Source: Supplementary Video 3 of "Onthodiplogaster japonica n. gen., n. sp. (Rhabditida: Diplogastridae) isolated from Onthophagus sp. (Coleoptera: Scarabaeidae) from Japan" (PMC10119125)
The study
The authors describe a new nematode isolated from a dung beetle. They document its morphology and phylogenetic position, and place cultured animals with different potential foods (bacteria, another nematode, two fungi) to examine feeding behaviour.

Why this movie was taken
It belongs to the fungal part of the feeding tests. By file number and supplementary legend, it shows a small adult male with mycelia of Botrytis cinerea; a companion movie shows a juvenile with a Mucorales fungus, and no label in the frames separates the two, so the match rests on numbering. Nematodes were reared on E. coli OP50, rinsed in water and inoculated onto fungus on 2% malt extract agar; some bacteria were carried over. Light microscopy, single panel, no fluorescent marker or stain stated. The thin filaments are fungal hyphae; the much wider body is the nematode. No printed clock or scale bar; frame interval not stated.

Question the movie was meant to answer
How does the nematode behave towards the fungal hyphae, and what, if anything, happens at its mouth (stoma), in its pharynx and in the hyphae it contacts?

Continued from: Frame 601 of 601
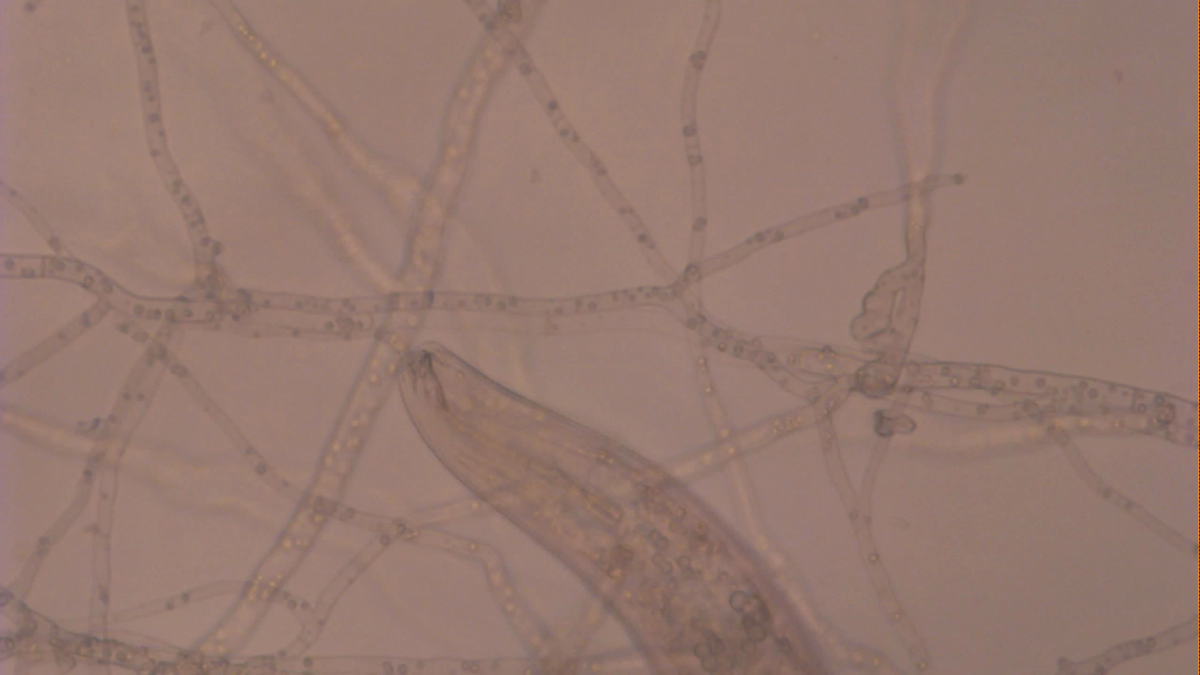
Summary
A growing hypha is a walled tube under turgor, so puncturing it should release cytoplasm. A diplogastrid can add suction by opening its pharynx with radial muscle. The fungus starts undamaged, its hyphae full of refractile granules (frame 1). The male is in view by frame 15 and advances until his lips meet a broad hypha (frames 19–39). Contents first step toward his mouth between frames 41 and 43. From frame 53 to about 99, granules run from the junction side to his lips and vanish, leaving faint walls. The next compartment, beyond a cross-wall, stays full. He moves to that cross-wall (frames 143–187) and breaches the second compartment near frame 197. It drains in steps, and between frames 241 and 301 more granules stream in from beyond the crossing hypha. After a search he settles farther along (frame 395) and clears the rest between frames 419 and about 445. He ends by searching with his head (frames 509–601). Neither emptied stretch refills at the end, and the thin strand running along the hypha never moves its granules.

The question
The movie answers most of this. The male feeds on the fungus: he presses his lips to one hypha at three successive sites, and its contents move to his mouth and disappear there. Drift and focus are excluded because granules in the adjoining strand stay in place throughout. At the mouth, the lips push and ease back about every 6–12 frames, while a spot inside the head slides along the body axis. In the pharynx, the probable median bulb lumen opens with the push and closes on release (best seen at frames 393–473). Sudden inflows often fall in pushes, but flow also continues between them and even with his mouth away, so turgor drives part of it. The teeth, the hole and granules inside the pharynx are not resolved, so swallowing is inferred. Some grazing of carried-over bacteria cannot be excluded.

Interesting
First, the hypha empties compartment by compartment. The first cross-wall is faintly visible before contact and holds back the second compartment until the male opens it. Another, near the crossing, lets granules past at first (frames 241–285) and later stands curved toward the drained side with granules held behind it (frames 451–601). Late closure of a septal pore would explain this; in other ascomycetes, Woronin bodies plug the pore after wounding and the septum bends toward the injured cell (PMC5745230). I am confident of the compartments, moderately so of late closure. It also favours septate Botrytis. Labelled Woronin bodies during feeding would test it.

Second, after draining one stretch the male moves on along the same hypha, to the cross-wall and then beyond it, toward cytoplasm that remains. Near the end he briefly re-touches the spent site. Leaked cytoplasm or wall stiffness may guide him; the moves are clear, the cue is a guess. Intact, punctured and washed empty hyphae could be offered to many animals.

Third, pushing and pumping are coupled at the wall, as tooth movement and pumping are one to one in predatory Pristionchus (PMC5677172). The bulb lumen also changes width with his mouth off the hypha (frames 361–373 and 577–585), so pumping does not require food intake. I am fairly confident of the rhythm, less of which parts move. High-speed imaging with fluorescent hyphal cytoplasm would show whether each stroke carries food.

